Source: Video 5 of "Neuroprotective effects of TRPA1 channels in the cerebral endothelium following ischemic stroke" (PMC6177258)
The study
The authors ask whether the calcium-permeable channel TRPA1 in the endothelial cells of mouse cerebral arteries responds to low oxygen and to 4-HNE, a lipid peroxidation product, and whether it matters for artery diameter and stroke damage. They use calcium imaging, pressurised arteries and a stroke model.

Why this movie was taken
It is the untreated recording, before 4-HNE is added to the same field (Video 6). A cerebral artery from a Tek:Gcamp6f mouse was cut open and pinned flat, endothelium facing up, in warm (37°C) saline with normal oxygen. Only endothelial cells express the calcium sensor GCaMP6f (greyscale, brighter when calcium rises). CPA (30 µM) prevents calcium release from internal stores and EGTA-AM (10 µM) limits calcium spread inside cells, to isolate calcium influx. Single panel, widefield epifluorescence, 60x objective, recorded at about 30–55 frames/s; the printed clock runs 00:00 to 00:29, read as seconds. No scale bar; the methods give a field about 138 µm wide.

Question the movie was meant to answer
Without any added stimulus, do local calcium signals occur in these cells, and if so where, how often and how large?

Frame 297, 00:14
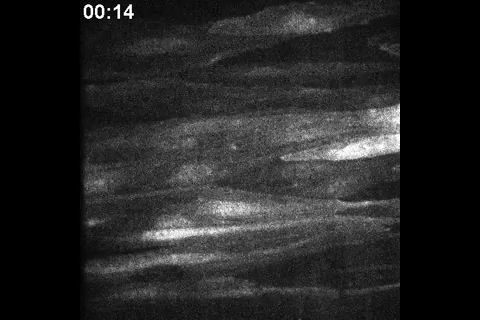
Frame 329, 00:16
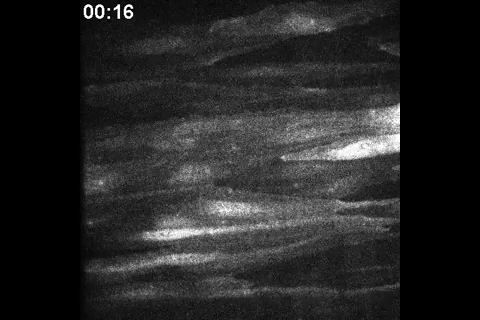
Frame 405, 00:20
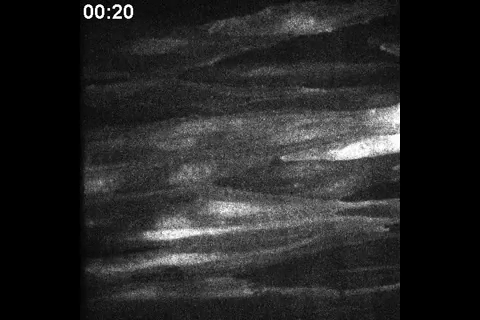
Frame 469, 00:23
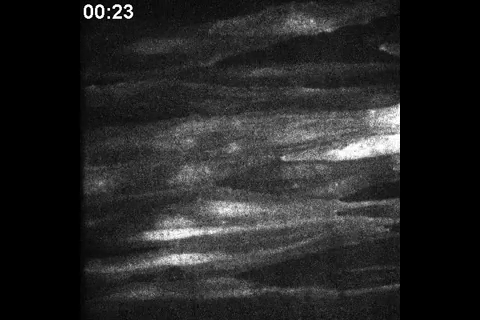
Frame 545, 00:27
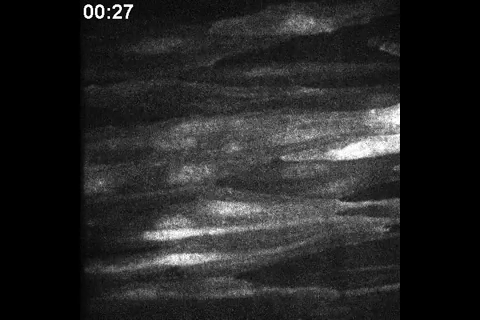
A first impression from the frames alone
One fixed influx site switches from silent to bursting and is still active at the end. Seen: the site is quiet for about 14 s. It lights up at 00:14–00:19, falls nearly to rest, returns at 00:22 and stays above rest until the end, with repeated peaks whose centres agree to within about half a micrometre. The last peak is the widest clearly seen, about 7 µm. Known: store release is removed by CPA, so influx is the best source; endothelial TRPV4 can open cooperatively in other arteries. Inference: a channel cluster has moved into a high-activity mode, perhaps at a projection to muscle. A slow change in local kinase activity, lipid signals or membrane potential could cause this. The second bout lasts far longer than most other events here.

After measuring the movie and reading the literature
Quiet calcium-entry spot turns on and stays busy
One fixed spot in an artery-lining cell showed no calcium signal for 14 seconds, then fired in two long bouts and was still active when recording ended; at least one clear match was seen in another untreated field, and what switches such spots on was not tested.

What could not be tested comes first: which channel, whether this spot needs external calcium, whether its channels cooperate, and whether it sits on a projection to muscle. No usable blocker control exists in the files I opened.

The observation holds for the one spot named. In endothelium with stores blocked by CPA, it is at baseline for 14 s, on from 14.35 to 19.24 s, near rest, then on from about 22 s to the last frame. Fitted centres agree to about 0.4 um, apart from a half-micrometre shift in the final decline; the signal widens from 2-3 um to 4.4 x 6.7 um. Drift, saturation and lasting focus change do not explain it.

The mode switch is unproven. Two bouts after a long silence are what a randomly intermittent site gives with probability 0.15, and the site was chosen by eye. The strict pattern recurs in 2 of 3 usable movies, at 1 of 4 traced sites in Video 10 (untreated, another field) and 1 of 4 in Video 11 (same field, hypoxia), and in 0 of 4 in Video 6. Traced sites were preselected. Within Video 5, 2 of 5 bright focal sites were long and 3 of 5 brief, so the reader's remark that this one outlasts most is fair.

Video 6, same field with 4-HNE, does not show the original centre restarting. Activity begins about 2.7 um away (registration uncertain by about 0.5 px, 0.2 um), lasts about 7 s, and apart from a weak blip at 11-11.7 s stays off. Several influx points thus lie close together, and blur may widen the late Video 5 peaks, though the two-sided slow halo looks like diffusion.

One measurement goes against simple independence. The field dims 9% and shifts at 12-13.6 s; this spot starts 0.75 s later and 3 other places begin slow rises at about 15-17 s. A neighbour in the same cell fires just before bout two. A shared trigger is therefore a live rival, not tested statistically.

The paper reports recurring and recruited sites, with a 240 ms mode and a duration axis ending at 0.8 s. The spot's duration lies nearer its store-intact transients, and zero calcium was tested on 4-HNE events only. Cooperative TRPV4 gating is known elsewhere; nothing here identifies it.

Caution: Videos 7 and 9 as decoded share frame-by-frame noise and seem to be one recording.

Verdict: real; probably an intermittent influx site of a known kind; cause open.

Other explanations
(1) Channel cluster switching to a high-activity or cooperative mode (reader). For: bouts of 4.9 s and at least 7.8 s against a published 240 ms mode; overlapping peaks. Against: two bouts only, p about 0.15; no resolved levels in the histogram, though a compressed 10 frames/s copy could hide them. About 12%.
(2) A shared trigger, such as a mechanical, flow or bath disturbance. For: the field dims and shifts 0.35 px at 12-13.6 s; onset here follows 0.75 s later, and slow rises at 3 other places follow at about 15-17 s. Also, neighbour C in the same cell, about 14 um away, fires at 21.2-21.8 s just before bout 2 starts at 21.8 s. Against: one coincidence each; Video 10 shows the pattern without a disturbance I identified, and I did not test that movie for one; bout 2 has no field-wide disturbance. About 13%.
(3) Residual store release despite CPA. For: duration and half-maximum area (about 23 um2) lie toward the paper's store-intact transients (mean 3.0 s, 47 um2). Against: CPA present; zero calcium abolished the 4-HNE-evoked events, not tested for spontaneous ones. About 9%.
(4) Several sites merged by blur. For: Video 6 has centres at about (227,148) and (220,153), and the Video 5 halo reaches (225,149); two components fit better than one (error 1968 vs 2152) and three slightly better (1887), a check. Against: the core stays put and the flanks rise on both sides. About 5% as the whole cause; it may widen late peaks.
(5) Focus, drift, compression or illumination artefact: under 1%.

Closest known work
Nearest opened: PMC6177258 (source), same preparation, recurring and newly recruited influx sites; differs in tabulating sub-second events. Next: PMC3765507 (opened, conference abstract), TRPV4 sparklets at myoendothelial projections, AKAP150/PKC and cooperativity; differs in mesenteric artery, muscarinic agonist, no time course. PMC7139994 (opened, passages): mouse carotid basal events with median duration 1.25 s (WT) and 4.25 s (TRPV4 knockout), so multi-second basal events are known; store block not established from what I read. PMC8488390 (opened, review passages): cooperative TRPV4 clustering. PMC3974850 (opened, passages): sparklets that often repeat at one site, in bladder muscle; cites persistent L-type sparklets (Navedo 2007), not read. PMC9922848 (opened): no sparklet passage returned. PMC3715993, PMC5779028 and PMC4403000, the primary TRPV4 papers, were not in the open collection, so a prior report of exactly this cannot be excluded. Left as new: only that multi-second spontaneous bouts under CPA/EGTA-AM are visible in untreated cerebral endothelium (2 of 2 untreated fields opened) but not described in the source text I read.

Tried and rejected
Drift, lasting refocus, saturation, repeated frames: rejected. The 12-13.6 s disturbance is rejected as the signal itself but not as a possible trigger. Stepwise amplitudes: a rest peak and a broad active range, no clean levels; not decisive at 10 frames/s on a compressed copy. Automatic event count: over-sensitive, 164-259 detections in Videos 5, 6, 10 and 11; used only to find candidates. Videos 7 and 9: frame-matched residual noise correlates at 0.72-0.83 against 0.01-0.12 at a 25-frame offset, and site traces at 0.95-0.997, so the files as decoded look like one recording with different contrast; not usable as a blocker test. The same check gives about 0 for Videos 5 and 6. Not run: a statistical test of onset coincidence across sites, a disturbance check in Video 10, and a random-site survey.
Corrected from my first version: repeat count 3 of 3 'independent' movies (they are 2 fields, strict pattern in 2 of 3); registration error; Video 6 silence; the coincident slow rises, previously left out.

